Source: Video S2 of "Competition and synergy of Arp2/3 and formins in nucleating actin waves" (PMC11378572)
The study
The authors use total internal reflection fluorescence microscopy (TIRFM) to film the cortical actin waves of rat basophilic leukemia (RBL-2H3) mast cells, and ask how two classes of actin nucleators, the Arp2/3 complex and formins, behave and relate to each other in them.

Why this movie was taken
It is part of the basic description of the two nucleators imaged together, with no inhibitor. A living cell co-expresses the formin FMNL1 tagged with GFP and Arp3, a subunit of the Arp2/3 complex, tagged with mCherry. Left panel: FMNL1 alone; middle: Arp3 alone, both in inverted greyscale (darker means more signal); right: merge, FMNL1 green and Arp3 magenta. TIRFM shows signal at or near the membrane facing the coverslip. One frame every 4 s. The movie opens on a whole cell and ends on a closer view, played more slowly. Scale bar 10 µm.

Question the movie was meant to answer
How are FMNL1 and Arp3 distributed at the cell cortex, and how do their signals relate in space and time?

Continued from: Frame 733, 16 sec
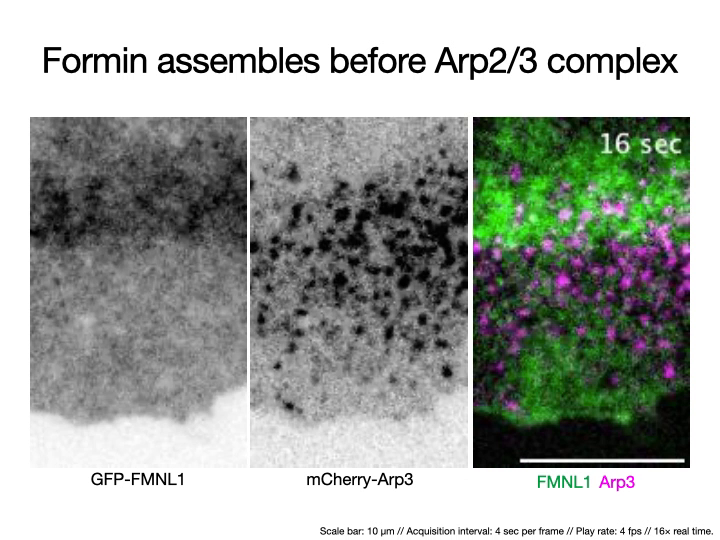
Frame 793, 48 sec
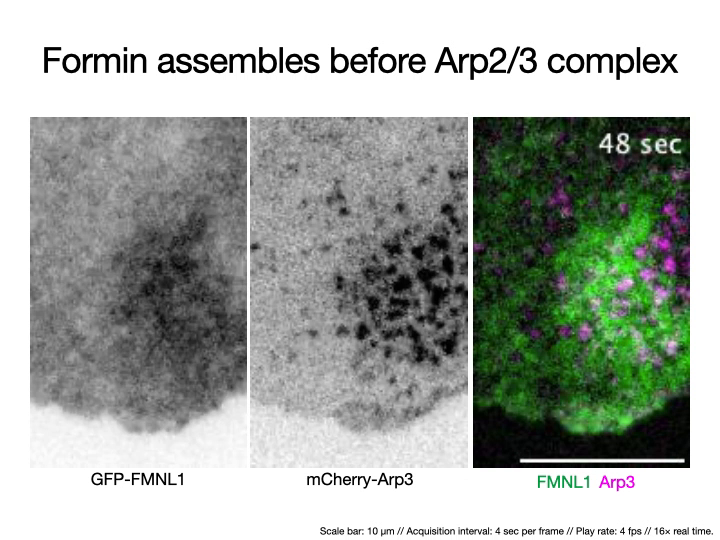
The cortex clears both nucleators and then fires again on a new path, and this third pass of the wave shows where formin's lead is weak. FMNL1 leaves inward by 32 s, from one flank first, and Arp3 puncta fade in place behind it. That same flank, nearly free of Arp3 by 32 s, re-fires at 36 s, so loss of branched actin may be part of recovery. It cannot be the whole trigger, because cortex nearer the margin had cleared earlier yet fills with FMNL1 only as the new wave spreads.

At 36 s a few Arp3 puncta appear with the first faint FMNL1, and by 40 s they form a strong cluster while FMNL1 is still building. This start does not resolve the order, and the whole-cell view does not either: closer to the flank margin, where the wave began, both markers rose in the same 32 s frame.

By 48 s Arp3 reaches almost to FMNL1's advancing side and outlasts it behind. Toward the bulging margin, FMNL1 extends about 4 µm beyond the dense puncta, over sparser puncta and the diffuse remains of the Arp3 rim that lined the edge at 44 s.

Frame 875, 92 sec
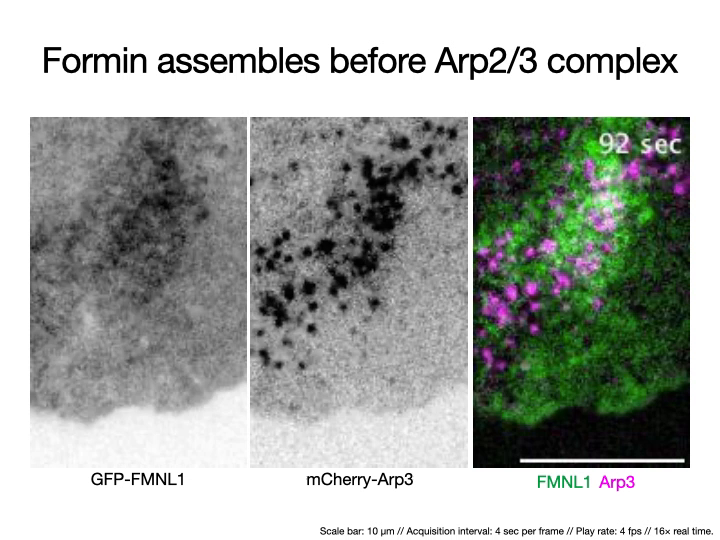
The cortex carries the wave around its curve and then re-excites the interior from two sides. This is the same recording, so it tests interpretation rather than repeatability. FMNL1 reaches the opposite flank by 76 s, and by 92 s it is concentrated mid-cell, about 8 µm from its main 84 s site. A single front at 0.5 to 0.6 µm/s would cover only about 5 µm, whereas the second patch, deeper on the first side, lay close enough to help fill the gap. That favours a merger, though contact itself is not resolved.

That second patch also shows formin first. FMNL1 rises in the deeper cortex by 76 s, about 3 s before Arp3, so by 84 s the puncta are strong while FMNL1 is already past its peak. In the whole-cell view, FMNL1 filled that flank's margin at 64 to 68 s with hardly any Arp3 puncta, and dense ones gathered only at 72 to 76 s.

Several Arp3 puncta near the first margin remain at 60 s as FMNL1 declines, so Arp2/3 does join there, but sparsely. The bulge has flattened by 68 s, as that FMNL1 patch disappears, so the protrusion is short-lived.

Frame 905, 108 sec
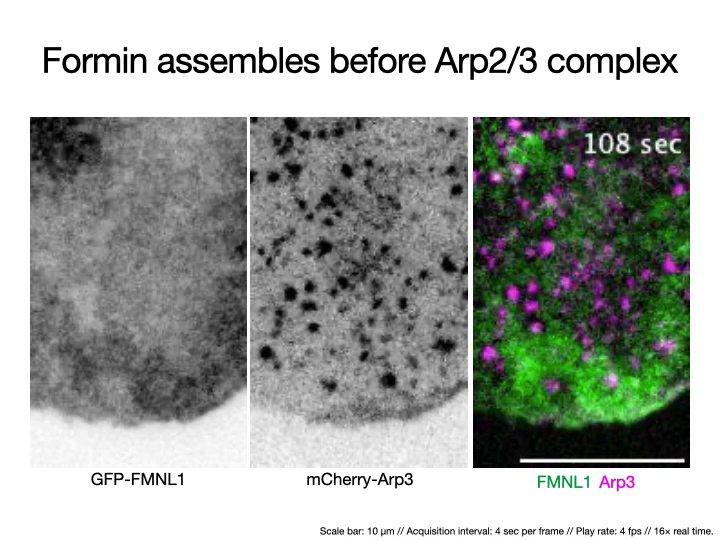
The cortex sends formin out from the merged activity in two directions, and Arp2/3 follows toward the margin at fewer and fewer sites. This is the same recording, so it refines local order. FMNL1 fills the middle at 96 s, splits by 100 s, and the outward front covers about 7 µm in the 12 s to 104 s, reaching the margin before most Arp3 puncta form there. Spot by spot the lead is short: at marginal sites with no puncta at 92 s, Arp3 rises typically about 2 s after FMNL1, sometimes 4 s or more and sometimes no later than FMNL1. Two of the large puncta are already strengthening at 100 s, as FMNL1 first builds around them. Arp2/3 therefore does join marginal FMNL1, but sparsely, probably where its activators cluster.

Mid-cell puncta weaken within about 8 s of FMNL1 leaving, while some older ones stay put throughout.

A thin Arp3 rim appears at the edge by 100 s and broadens as the margin smooths outward. As in the earlier bulge, where a rim lined the edge at 44 s, branched actin may help push here.

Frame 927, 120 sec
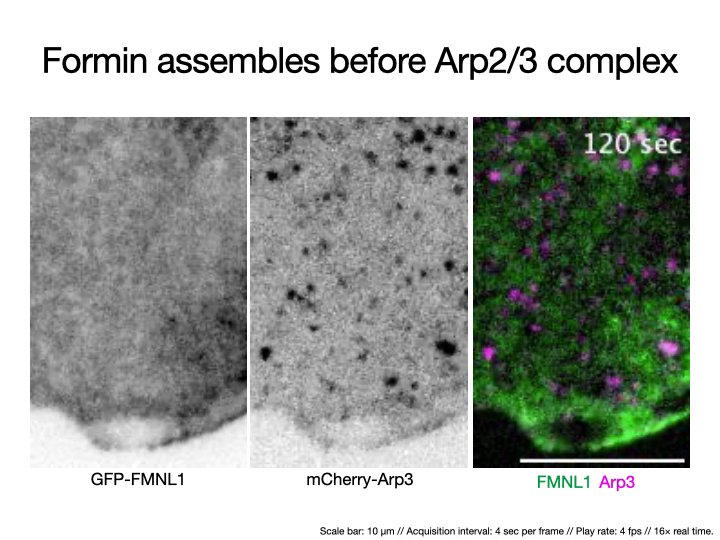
The cortex closes this cycle by dropping FMNL1 before its few marginal Arp3 sites disassemble, while the edge pushes out. FMNL1 clears much of the margin between 112 and 116 s and weakens on the remaining flank by 120 s. The largest marginal Arp3 punctum, strengthened by 112 s, stays in place, and small ones have formed nearby, but still no dense field follows. Mid-cell puncta keep fading.

The edge advances about 1.5 µm in 12 s. The area behind its rim that loses both markers lies largely beyond the 108 s margin by 120 s, which supports newly extended membrane arching over the glass and touching mainly at the rim. FMNL1 marks that rim more clearly than Arp3, although an Arp3 rim preceded the gap, so either nucleator could have helped push.

Deeper, FMNL1 rises weakly by 120 s beside already strong Arp3 puncta. In the whole-cell view this is a band that stood nearer the flank at 108 to 112 s and has moved inward, leaving those puncta behind it. Newly rising Arp3 appears with FMNL1 in the same frame, so onset order there is not resolved.

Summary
The ventral cortex of this mast cell is excitable: patches recruit FMNL1, add Arp3 puncta, lose both and fire again, roughly every 36 s. Activity spreads as waves at about 0.5 to 0.7 µm/s. Arp3 puncta stay in place while FMNL1 clears around them, so nucleators are recruited and released locally.

In the enlarged region, FMNL1 and Arp3 start near the margin at 0 s. By 16 s an FMNL1 band has moved inward, leaving a field of Arp3 puncta that mostly fades by 32 to 40 s. A second wave enters from one flank at 36 to 40 s, having begun near that flank's margin at about 32 s; it curves through deeper cortex and reaches the opposite flank by 76 s. A third wave, visible at the first side's margin from 64 s, enters the view by 76 to 80 s; the two probably merge, and FMNL1 fills the middle by 96 s, then splits. FMNL1 reaches the margin by 104 s and largely clears by 120 s, while the edge advances. The later passes replay the same recording.

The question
FMNL1 forms broad, diffuse bands; Arp3 forms discrete puncta that overlap the band and trail behind it. The movie answers clearly for this cell's travelling waves. Across the whole cell the Arp3 signal follows FMNL1 by about 3.6 s, just under one frame. The lead is shortest on the way up, about 1 to 2 s at half-rise in the first wave, and longest on the way down, where Arp3 typically outlasts FMNL1 by 6 to 8 s and locally by about 10 s. The best evidence is that every part of the cell shows the same sign of lag, the offset turns with wave direction, and FMNL1 fills the flank margin at 64 to 68 s before Arp3 puncta gather at 72 to 76 s. Order is unresolved where a wave begins at 32 s and at many single marginal puncta. This is one cell, and order does not show that Arp2/3 recruitment depends on formin. In the study's companion movies, waves of another formin, mDia3, and of active Cdc42 continue when CK-666 removes most Arp3 signal, so branched actin is not needed to launch those waves.

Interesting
1. Marginal FMNL1 gains fewer Arp3 puncta (52 to 64 s, 104 to 120 s), covering about half the area seen further in, although diffuse Arp3 does rise. The margin can fill with dense puncta at 0 to 4 s, so this is not a fixed property of the place. Activators may be scarce at those moments, which is a guess. Test: image N-WASP or WAVE with both nucleators, and recruit active FMNL1 optogenetically.

2. Some Arp3 puncta precede the front (0 to 8 s) or outlast neighbours. They may be a separate population, such as endocytic sites, or wave sites with slower branch turnover. Moderately sure they differ; identity unknown. Test: track lifetimes with clathrin, FBP17 and cortactin labels.

3. Edge advances begin with a thin Arp3 rim: at 44 s, before FMNL1 builds up at the edge, and at 100 to 104 s. In both cases a dim strip then forms behind the rim, and the first bulge flattens by 68 s. Arp2/3 may start these protrusions, unlike in the waves, where formin leads. Low confidence, because there are few examples and membrane contact also changes. Test: add a membrane marker and actin probe, and inhibit each nucleator acutely.

